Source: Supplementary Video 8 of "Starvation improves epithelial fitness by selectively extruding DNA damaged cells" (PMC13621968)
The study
The authors grow confluent monolayers of MDCKII dog kidney epithelial cells, replace complete medium with HBSS (a salt solution, "starved"), and study cell extrusion (the process by which a cell is squeezed out of an epithelial layer), together with autophagy and lysosomes.

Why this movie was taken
It is part of the live imaging of lysosomes in starved monolayers. Cells were transfected with LAMP1-tdTomato (red), a lysosomal membrane protein, so expression may differ between cells. CellMask (green) stains the plasma membrane; yellow is where red and green overlap. It is a single panel, a fluorescence time-lapse of the same field as Supplementary Video 7, picked up 2 h into starvation. There is no fed control in this movie. Frames are 5 min apart, 25 frames; the printed clock (h:min) runs from 02:00 to 04:00. Scale bar 10 µm. The exact microscope used is not stated for this movie.

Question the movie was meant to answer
During this period of starvation, where is the LAMP1 signal in the cells, does its distribution change, and what happens to the cells' shape, membrane and position in the layer?

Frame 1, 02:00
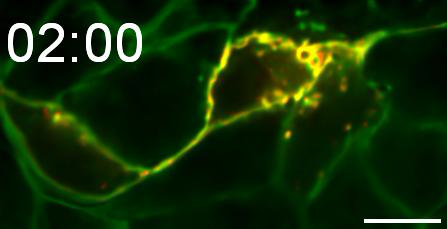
This is a sealed sheet of kidney epithelial cells, joined at their lateral membranes and living on its own reserves after two hours without amino acids, serum or growth factors. Lysosomes are its recycling compartment: in starved cells generally, mTORC1 activity falls, autophagosomes deliver cytoplasm to lysosomes, and lysosomes often gather near the nucleus [PMC7078236]. They can also move outward and fuse with the plasma membrane, so the movie asks where lysosomes go here and whether the cell carrying them keeps its place in the layer.

The monolayer is still continuous, with CellMask outlining close-packed neighbours. LAMP1-tdTomato is strong in one central cell and weaker in a few others, while the remaining cells are probably untransfected. In the central cell, LAMP1 is already mostly peripheral, nearly continuous along the border with clusters at one end, including a ring about 2 µm wide that looks like a swollen endolysosome or vacuole. The neighbour beside that end holds scattered puncta.

Overlap with CellMask could mean lysosomes docked beneath the membrane, LAMP1 inserted into it by fusion, or newly made, overexpressed LAMP1 travelling through the surface, a normal route to lysosomes in other cells [PMC13193097]; endocytosed dye could also label the vesicles. The companion movie of this field shows LAMP1 along the same border at 1 h of starvation, so the pattern is not new. Without a fed frame, starvation cannot yet be credited with it.

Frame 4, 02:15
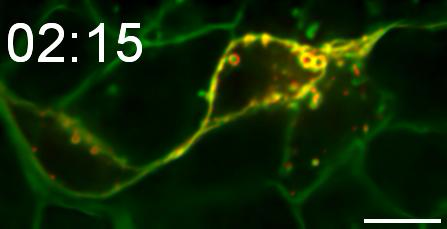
The central cell's endolysosomes stay mobile and keep remodelling beneath its membrane, while the cell itself holds its shape and place in the layer. The swollen pair at its crowded end persists throughout, so these are stable compartments that are probably tethered there. By 02:15 one encloses LAMP1 signal, perhaps membrane taken inward or a smaller vesicle lying above or below it.

At the opposite end, a ring about 1.5 µm wide appeared just inside the membrane by 02:10 and is still separate from it. It could have been transported, grown by fusion or drifted into focus. Its LAMP1 rim surrounds some CellMask signal, which favours endocytosed dye as one source of the overlap. CellMask puncta without LAMP1 also lie just across the border, in or on the apparently untransfected cell, as dye uptake would predict.

LAMP1 along the border looked smoother at 02:05 and beaded again later, fitting vesicles docked against a membrane that also carries LAMP1; no fusion is resolved. Small rings are now clear in the far transfected cell, and the adjacent neighbour's puncta keep changing position, so endolysosomal activity is not confined to one cell.

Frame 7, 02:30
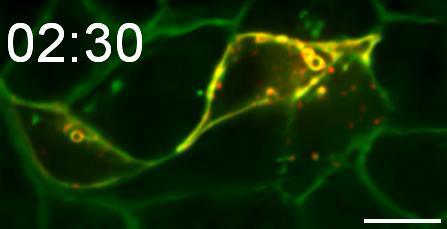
The far transfected cell begins to draw in its outer end while endolysosomes remodel in at least two cells and the sheet stays intact. Its outer corner, at the edge of the field until 02:15, retreats by about 1.5 µm by 02:30, leaving the cell about 20 µm long, while the opposite tip stays put. Neighbours' CellMask borders follow without a gap, so this could be early contraction or pushing by neighbours.

In that cell, two rings lying side by side at 02:25 are replaced by one larger ring, about 1.7 µm across, with a small remnant beside it. That suggests homotypic fusion, though osmotic swelling or a change of focal plane could look similar.

The central cell's swollen pair turns but stays at the crowded end, and by 02:30 one member is clearly larger, perhaps through exchange of membrane between the two. The LAMP1 signal inside the pair has moved or gone, so it was probably not a fixed internal structure. The ring at the opposite end vanished by 02:20, but a similar ring sits within the upper border by 02:25, so it may have moved along the membrane; exocytosis is unproven.

LAMP1 remains mostly peripheral in this cell. Parts of its lower border are smoother by 02:30, as the clustered vesicles thin out, whether by dispersal, loss from focus or fusion.

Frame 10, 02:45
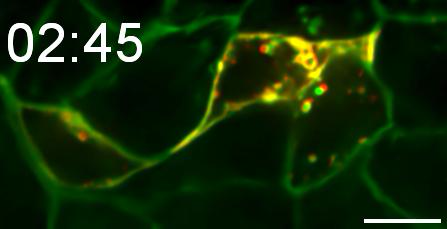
Endolysosomes may now be meeting endocytic cargo. In the neighbour beside the crowded end, a vesicle carrying both signals at 02:35 gives way by 02:45 to two pairs, each a CellMask-rich body against a LAMP1-positive one. A similar pair lies inside the central cell's upper border, where a LAMP1 ring sat at 02:35. Dye-loaded endosomes docking on lysosomes, perhaps before content exchange, would explain this. Movement between channel exposures could also separate one vesicle's two signals, and the neighbour's two pairs are offset the same way, as shared movement would produce; the central cell's pair is offset the other way.

In the central cell, the swollen pair remains tethered while LAMP1 vesicles gather into a dense clump on the lower border from 02:40. LAMP1 and CellMask also thicken together at the corner of its crowded end; membrane folding or tilt could do this as well as vesicle delivery.

The far transfected cell keeps shortening slowly, to about 19 µm, as its outer end draws in and neighbouring borders stay joined to it. Its large ring is compact by 02:45, so its enlargement was transient or it left focus. No cell leaves the layer.

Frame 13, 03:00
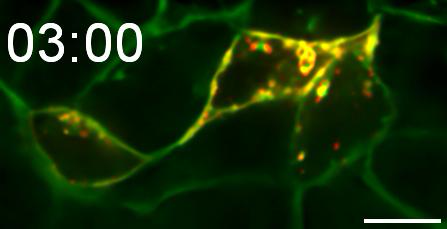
Endolysosomes appear to be taking in endocytic cargo in the neighbour beside the crowded end. Its two pairs are still separate at 02:50, but by 02:55 a single elongated body has LAMP1 around a CellMask-rich interior, and at 03:00 the two signals overlap more. Docking followed by fusion would explain this, although one pair could have left focus. In the central cell, two LAMP1 bodies flank a CellMask-rich one by 03:00, so such contacts probably continue.

The central cell's swollen compartments are less firmly held than I suggested: at 02:55 the larger ring stands apart from a small one at the border, and by 03:00 they form a cluster of at least three lumens. Regrouping, partial fusion or vesicles rising into focus could produce that.

The dense lower-border clump spreads along the membrane by 02:50, then breaks into beads. LAMP1 remains largely peripheral, without resolved exocytosis.

The far cell gathers small vesicles under its upper border and shortens by nearly 2 µm more, to about 17 µm, so its retreat is gaining pace. Its outer end rounds while the tip facing the central cell stays fixed. Neighbouring borders stay joined to it, and no cell leaves the layer.

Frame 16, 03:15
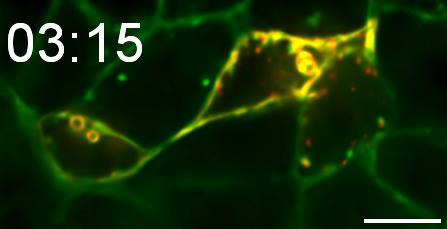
The far transfected cell continues to contract while its endolysosomes consolidate into fewer, larger compartments. It is now about 15 µm long, and it has lost roughly a fifth of its area since 02:30; its outer end has rounded while neighbouring borders fill in behind it. Its small vesicles give way by 03:05 to two LAMP1 rings, which persist to 03:15 at about 2 and 1.7 µm across without merging. Fusion followed by slow membrane retrieval would explain this, as would osmotic swelling or vesicles entering focus.

In the central cell, the multi-lumen cluster compacts against the border shared with the neighbour and keeps rearranging, ending as two abutting rings, so its lumens have not fully merged. LAMP1 beads thin along the lower border while the upper border beside the cluster stays thick, which suggests redistribution without proving exocytosis.

The elongated body in the neighbour is gone by 03:05, so its proposed fusion cannot be followed further. CellMask puncta without LAMP1, seen beside the central cell from the start, are again clear in the apparently untransfected cell alongside, supporting dye uptake. The central cell's tapered end opens by about 2 µm, perhaps through a focal change; no cell leaves the layer.

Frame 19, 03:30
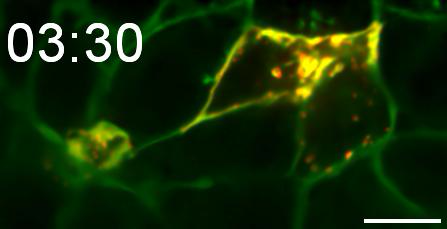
The far transfected cell's slow contraction turns into collapse, and it is probably beginning to extrude. It is still about 14 µm long at 03:20, then shortens to roughly 12 µm by 03:25 and under 9 µm by 03:30. Neighbouring CellMask borders extend toward it with no visible gap, suggesting that the sheet seals as it shrinks. In other MDCK sheets, neighbours do this with basal lamellipodia and a contractile actomyosin ring [PMC7810754]; neither actin nor height is seen here.

The far cell's two LAMP1 rings are gone by 03:25, when LAMP1 and CellMask thicken together on the adjacent border. Lysosome fusion with the membrane fits, as do collapsed vesicles pressed against folding membrane. By 03:30 both signals fill much of the cell. Faint LAMP1 puncta outside its reduced outline may mark remaining processes or debris.

The central cell's body stays in place, but its LAMP1-rich tapered tip, which pointed at the far cell, pulls back by about 2.5 µm between 03:25 and 03:30, leaving a CellMask border between them. Loss of the far cell's anchorage or the central cell's own contraction could cause this. Its ringed compartments become a dense clump with a separate LAMP1 body nearby.

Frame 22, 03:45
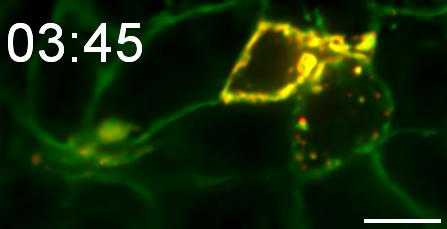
The far transfected cell is probably completing its extrusion. By 03:35 it is reduced to a blurred body about 4 µm across carrying both signals, while the neighbours' CellMask borders converge around it with no visible gap. It has probably risen out of focus as the sheet closes, though height is not imaged; streaks and puncta with LAMP1 left nearby may be its processes or debris.

The central cell is now contracting in earnest. Its tapered end, which had just begun to pull back, retracts steadily by another 7 µm or so by 03:45, and the neighbours' shared border lengthens behind it, so contacts are exchanged without tearing. The rounding neighbour also encroaches on its crowded end. Active contraction, pushing by neighbours or both could drive this.

LAMP1 and CellMask thicken along the shrinking lower border from 03:40, fitting vesicle docking or fusion, but also membrane folding. Ringed endolysosomes are again distinct at 03:45, so not all have fused with the surface.

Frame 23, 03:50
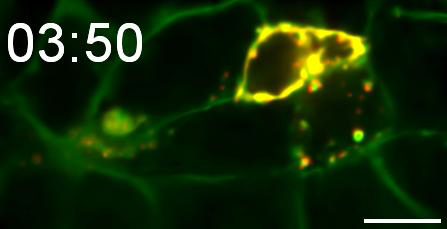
The central cell is contracting from both ends and may be following the far cell toward extrusion. Its tapered end retracts another 2 µm or so and its crowded end now pulls in by about 1 µm, while the neighbours' shared border extends behind it without a gap. Small LAMP1 puncta lie just beyond the withdrawn tip, perhaps left in retraction fibres or shed membrane.

As the cell shortens, its border becomes a thicker, nearly continuous band of LAMP1 and CellMask, and the distinct rings of 03:45 give way to a solid clump and thickened rim. Lysosomes fusing with the surface would explain this, but so would vesicles packed against folding membrane or a cell growing taller. The crowded end opens around a dark space, either cytoplasm in a rounding cell or a large vacuole.

The neighbour's endolysosomes brighten at the same time: vesicle signal rises by more than half in LAMP1 and about doubles in CellMask since 03:45. A body about 1.5 µm wide is packed with CellMask and also carries strong LAMP1, consistent with endocytic cargo in an endolysosome. Uptake of membrane from the contracting cell is one possible source, though vesicles entering focus could contribute. The far cell's rounded remnant persists above or within the closing sheet.

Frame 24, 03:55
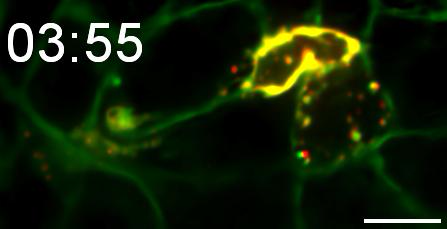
The central cell keeps contracting, now along most of its outline. It shortens from about 19 to 17 µm, drawing in at both ends, while the neighbours' shared border stays joined to its retreating tip without a gap. Its lower border buckles inward where the neighbour beside it presents a rounder edge, so outside pushing, internal contraction or both may be acting.

The LAMP1- and CellMask-rich border thickens markedly, especially along the top, and the internal clump becomes a wedge continuous with the lower border. Lysosome docking or fusion would explain this, but so would membrane folding as the cell shrinks; a few separate LAMP1 puncta remain inside. The dark space at the crowded end now connects with the rest of the interior, which favours cytoplasm over a vacuole.

LAMP1 puncta still lie beyond the tip. The neighbour remains rich in vesicles carrying both signals, several lined up along its near border, which would fit continued uptake of dye or shed membrane. The far remnant persists, now with a small dark lumen. The central cell is not yet out of the layer.

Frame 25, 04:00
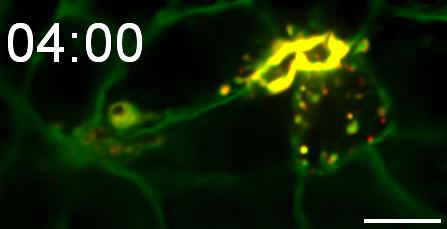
The central cell is still collapsing inward and looks close to extrusion, but it has not left the layer when the movie ends. It shortens from about 17 to 15 µm as both ends withdraw. Neighbouring borders stay joined to it without a gap, while small bodies carrying LAMP1 and CellMask lie beyond both ends, probably shed membrane or retraction fibres. The neighbour beneath it in the plane of the sheet holds about a dozen LAMP1 vesicles away from the shared border, against about half that at 03:00, but does not shrink.

The internal wedge now reaches the opposite border, dividing the interior into two dark spaces inside a thick LAMP1- and CellMask-rich rim. An infolded membrane or packed endolysosomes could form this bridge. The cell's summed LAMP1 signal has not risen during contraction, so crowding of existing membrane could account for the brighter rim; saturation could hide a gain and conceals whether LAMP1 has entered the plasma membrane. The far remnant is a round body about 3 µm wide whose dark lumen, perhaps a vacuole, has enlarged.

LAMP1 was already peripheral before either cell contracted, and border enrichment intensified during contraction. Both collapsing cells express LAMP1-tdTomato, so without a fed control, expression may contribute alongside starvation.

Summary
Cells in a starved epithelium must recycle their contents while keeping a sealed barrier. Lysosomes and late endosomes do the recycling, and when a cell leaves, its neighbours close the space. From 02:00 to 03:15 the sheet stayed intact, but the far transfected cell was already contracting slowly, from about 20 µm at 02:30 to 15 µm at 03:15, while it formed larger endolysosomal rings, probably by fusion. The central cell carried LAMP1 mostly along its border, with ringed endolysosomes regrouping at one end. Vesicles carrying CellMask met LAMP1 compartments, suggesting endocytic traffic (02:35–03:00).

The far cell then collapsed from about 14 to under 9 µm between 03:20 and 03:30, lost its rings, and by 03:35 was a rounded body amid converging neighbours, probably extruded. The central cell's tip began retracting between 03:25 and 03:30. The cell then shortened from both ends to about 15 µm by 04:00, with a thick rim of LAMP1 and CellMask, but remained in the layer. Neighbouring borders stayed joined without visible gaps. The adjacent LAMP1-expressing cell did not collapse; its vesicles became brighter and more numerous in both signals from 03:50.

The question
The movie answers this partly. LAMP1 was on the border and in vesicles from the start in the central cell (02:00), and the companion movie of this field shows border LAMP1 at 1 h of starvation, so this movie misses any arrival at the periphery. Its distribution did change: ringed endolysosomes regrouped until 03:15, then the border signal intensified as the cell contracted (03:50, 04:00). The cell's summed LAMP1 did not rise, so crowding of existing membrane could explain that. The far cell shortened, collapsed and probably extruded (02:20–03:35); the central cell contracted without leaving, while the sheet stayed sealed.

The movie does not show whether lysosomes fused with the plasma membrane: docked vesicles, folded membrane and saturated signal look alike. Without height, fed cells or an expression control, extrusion and its link to starvation remain inferred.

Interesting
First, the two collapsing cells met, or nearly met, at their tapered tips, and the second cell's tip pulled back within the same five minutes as the first's final collapse. Sudden loss of anchorage, a death signal or similar LAMP1 expression could explain this. The timing is clear, but causation is a guess. Laser-triggering extrusion of one cell and imaging its neighbours' myosin and calcium would test it.

Second, both collapsing cells had LAMP1 along their borders beforehand, whereas the neighbour with mainly punctate LAMP1 stayed. In companion LysoTracker movies, tracked lysosomes in a pre-extruding cell lay mostly near its border, and in a staying cell many lay inside, so peripheral lysosomes may not need LAMP1 overexpression. These are still very few cells. Tagging endogenous LAMP1, scoring many starved and fed cells, and staining surface LAMP1 without permeabilisation would test this and reveal exocytosis.

Third, LAMP1-positive fragments lay beyond the retracting tip and around the far remnant, the border left behind kept CellMask but lost most LAMP1, and the adjacent neighbour gained vesicles carrying both signals as the central cell shrank. Shedding is likely; uptake by the neighbour is suggestive, because that cell makes its own LAMP1-tdTomato and focus may have shifted. Volumetric imaging with differently labelled neighbours would distinguish them.

